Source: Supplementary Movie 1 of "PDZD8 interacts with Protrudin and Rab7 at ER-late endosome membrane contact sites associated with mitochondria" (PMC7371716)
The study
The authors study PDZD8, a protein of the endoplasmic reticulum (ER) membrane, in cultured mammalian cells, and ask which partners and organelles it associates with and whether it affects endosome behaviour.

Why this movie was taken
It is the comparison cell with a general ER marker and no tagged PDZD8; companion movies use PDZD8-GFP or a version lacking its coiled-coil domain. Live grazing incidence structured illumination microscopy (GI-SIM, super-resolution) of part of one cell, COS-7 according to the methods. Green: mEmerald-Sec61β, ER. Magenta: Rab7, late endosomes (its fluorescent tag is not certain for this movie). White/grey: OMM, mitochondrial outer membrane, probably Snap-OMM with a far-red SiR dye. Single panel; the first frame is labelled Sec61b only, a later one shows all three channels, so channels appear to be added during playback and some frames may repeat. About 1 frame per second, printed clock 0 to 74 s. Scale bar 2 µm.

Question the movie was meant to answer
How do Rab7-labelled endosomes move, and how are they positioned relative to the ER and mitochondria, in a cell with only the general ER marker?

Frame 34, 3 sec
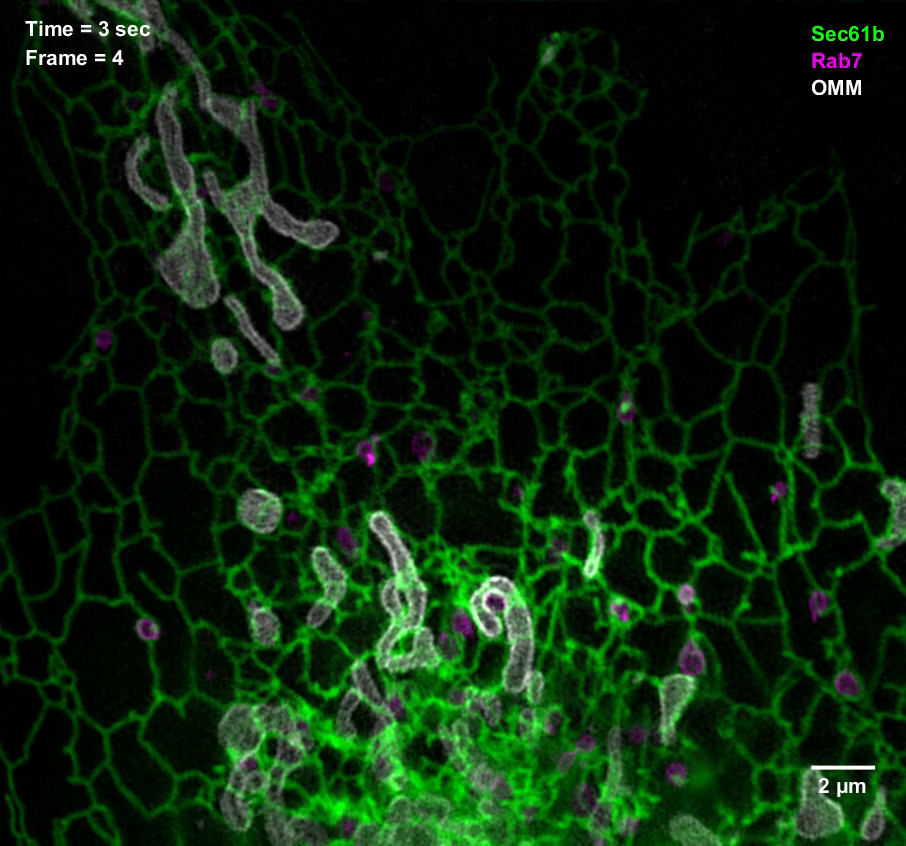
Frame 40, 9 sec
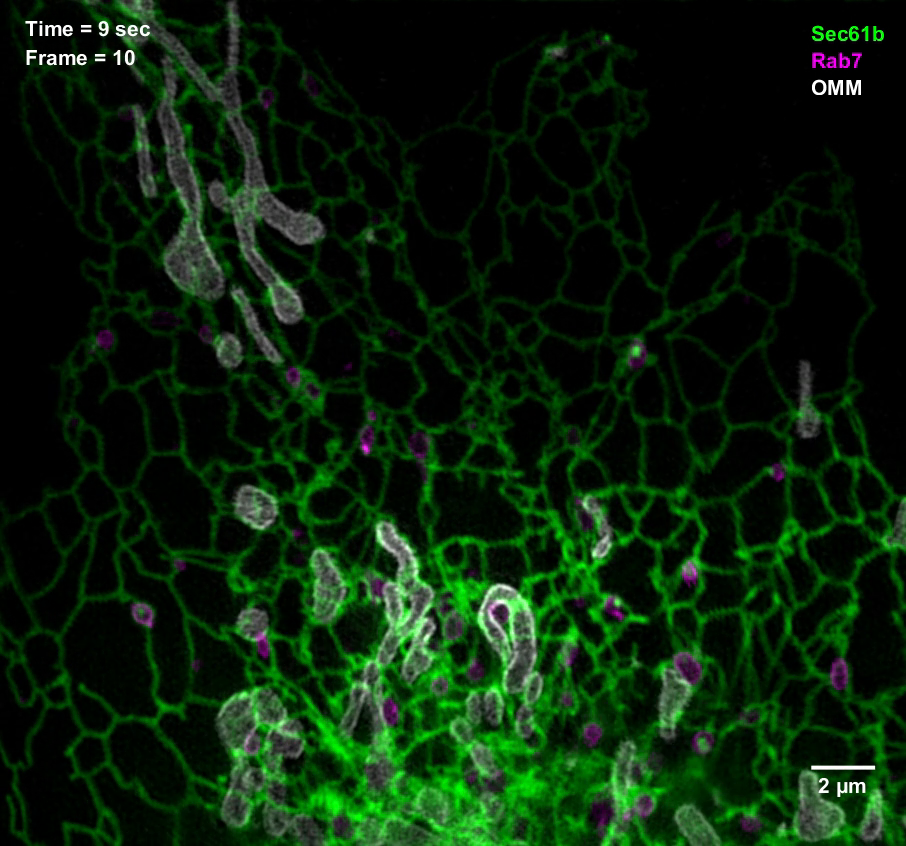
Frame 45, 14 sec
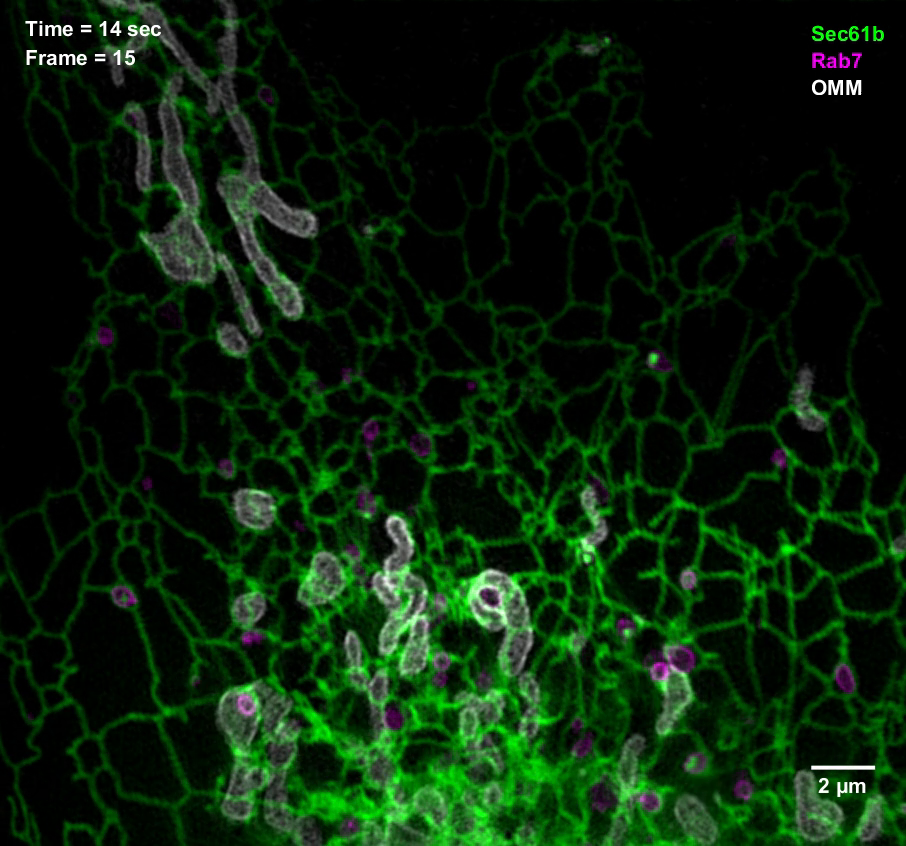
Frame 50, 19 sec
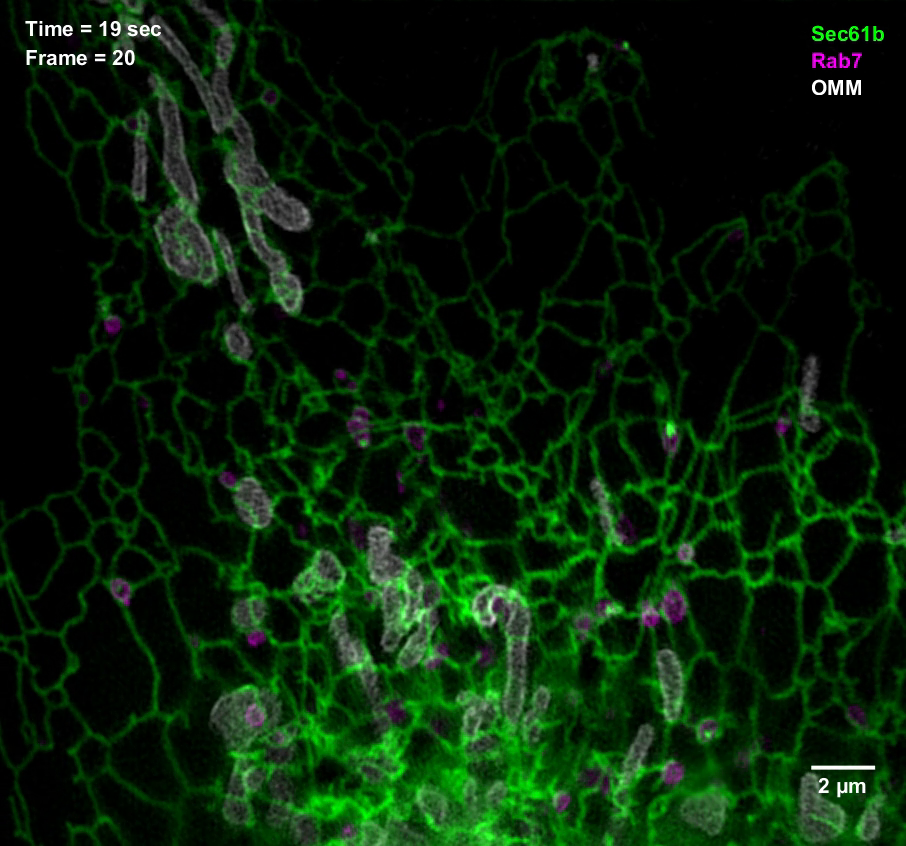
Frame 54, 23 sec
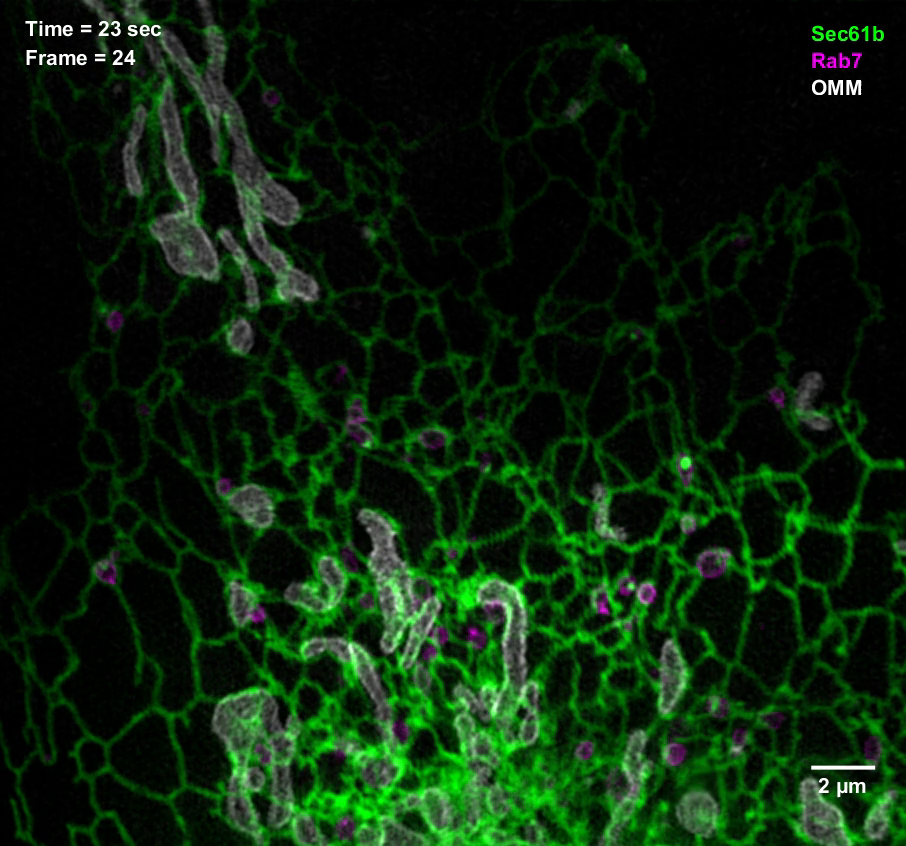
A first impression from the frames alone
One mitochondrial tip appears to keep one late endosome through coiling, straightening, refolding and a final narrow extension. Seen: a Rab7 body sits inside the hook at 0-17 s, lies beside or at the tip after straightening at 38-39 s, stays at the apex to about 59 s, is still at the tip when it folds at 62-63 s, and is at the end of a narrow outward tip at 73-74 s. Most other endosome-mitochondrion pairings here last seconds. Inference: a tip-specific flexible link, with the endosome possibly steering the shape of the mitochondrial end or towing out a thin tubule. A coil is not needed for retention, so simple caging is not enough. Identity is uncertain because Rab7 is weak at about 20-38 s and near 71 s, so replacement by another endosome is possible.

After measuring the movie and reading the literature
An endosome stays beside a reshaping mitochondrion
In one event in one cell, what looks like a single late endosome stays against the same mitochondrion for 74 seconds while it uncoils, straightens and refolds, and in the last two or three frames it moves outward with the mitochondrion's end drawn out behind it.

In one event in one cell, a late endosome and a mitochondrion stay together for 74 seconds while the mitochondrion changes shape. What holds or moves them was not tested: microtubules are unlabelled, the frame rate is too slow for lag, and no contact-duration null was computed.

The file opens with thirty repeated frames; the other 75 are distinct. In each, a Rab7-marked body lies against the same mitochondrion. It sits first in a coil, then on the inner face of a hook. As the mitochondrion straightens it passes to the free end, goes down with that end as it folds, and at frames 103-105 moves outward with a tapered piece of mitochondrion behind it.

Identity is likely but not certain. Over frames 31-65 it rests on the eye. From 66 to 105 a hand-seeded ring fit gives a steady 0.57 µm diameter, but such a fit always returns a ring. Rab7 is almost lost at frame 102, just before a jump of 0.83 µm; a ring remains in red. I put replacement at about 10%.

The steps of endosome and mitochondrial end correlate at 0.72 over 19 steps, against at most 0.35 for 28 other Rab7 tracks. The end was marked by hand and not blind, one large step carries much weight, and the last eleven frames are not covered. The 0.35 track lies on this same mitochondrion and may be a poor track of this endosome.

The reader's stronger wording does not hold. The endosome is not at the tip before about frame 69, so a tip-specific link is not shown; the contact slides. Caging would explain the coiled stage, not the later half minute at a free end. The endosome leads at the end, but pulling, pushing by mitochondrial motors (known in COS-7) and riding a shared track all remain.

Long pairings are not special to this cell: one example was seen in each of the three companion movies, two with gaps, and one elsewhere in this movie. Drawing-out was seen in none of the three. The paper itself follows an endosome in an uncurling mitochondrion for 32 s with PDZD8 overexpressed, and prints this hook in Supplementary Fig. 5 without comment. The nearest earlier work I opened shows mitochondria bound to lysosomes, moving with them and stretched between them; contacts of 88 s on average are known in neurons.

The pairing is real. What is new is one clear example, without tagged PDZD8, of a contact passing from a bend to a free end.

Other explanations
1) Both organelles ride the same microtubule or ER tubule without a tether: about 22%. For: ER moves with them, and mitochondria are reported to hitchhike on ER (abstract only). Against: they stay together through a fold and a reversal. Not separable at 1 frame/s.
2) The mitochondrion's own motors extend the end and push or carry the endosome: about 10%. For: KIF5B-driven tubulation exists in COS-7. Against: the inward jump with folding at 92-93. Leading position alone does not separate pulling from pushing.
3) Replacement by another endosome at some point: about 10%. For: dim Rab7 at 55-64 and 102, then a 0.83 µm jump, and hand-seeded fitting. Against: a ring visible in every frame, and the brighter Rab7 body passing at 86-94 stays separate.
4) Caging or crowding alone: about 3%. Sufficient for 31-50, not for a free end at 71-105.
5) Display artefact: rejected for presence of the pair, because ring and mitochondrion are separately resolved from frame 68. The bright band at the contact (93-94, 99) may be summed signal and is not used.

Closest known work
Nearest opened: PMC5670236 (passages). SIM of lysosomes and mitochondria: lysosomes adhere to or are trapped among mitochondria, small mitochondria stay bound to a lysosome and move with it, and one mitochondrion attached by its ends to two lysosomes is stretched. Differs: lysosomal dye rather than Rab7, no ER channel, slower sampling.
PMC7371716 (source, passages and two figures opened): persistent pairing, including in a curl, with PDZD8 overexpressed; no towing in what was read.
PMC7985376 (opened): mitochondria-lysosome contacts in human neurons last 88 s on average, so 74 s is ordinary.
PMC7478960 (opened): KIF5B-driven mitochondrial tubules at ER contacts; no leading endosome in the passages read.
Abstract only: PMC8429648 (ER-lysosome-mitochondrion contact at division), PMC11318672 (mitochondria hitchhike on ER), PMC10998583 (force-driven mitochondrial tails).
Left as new: one example, without tagged PDZD8, of a contact that passes from the inside of a bend to a free end and persists through refolding.

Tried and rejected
Automatic end detection failed, as the endosome ring merged with the mask; its distance column equals the exclusion radius and is not informative. Centroid tracking on red minus green was biased by ER overlap and was replaced by hand-seeded ring fitting. Lag analysis not attempted at 1 frame/s. No contact-duration null was computed; Rab7 tracks move a median 1.21 µm net in 30 s, which is context, not a test. The reader's 'most other pairings last seconds' is not upheld: of two other mitochondrial sites examined here, one keeps a Rab7 body in a pocket over about frames 56-105 in 5-frame samples, and one shows changing partners.

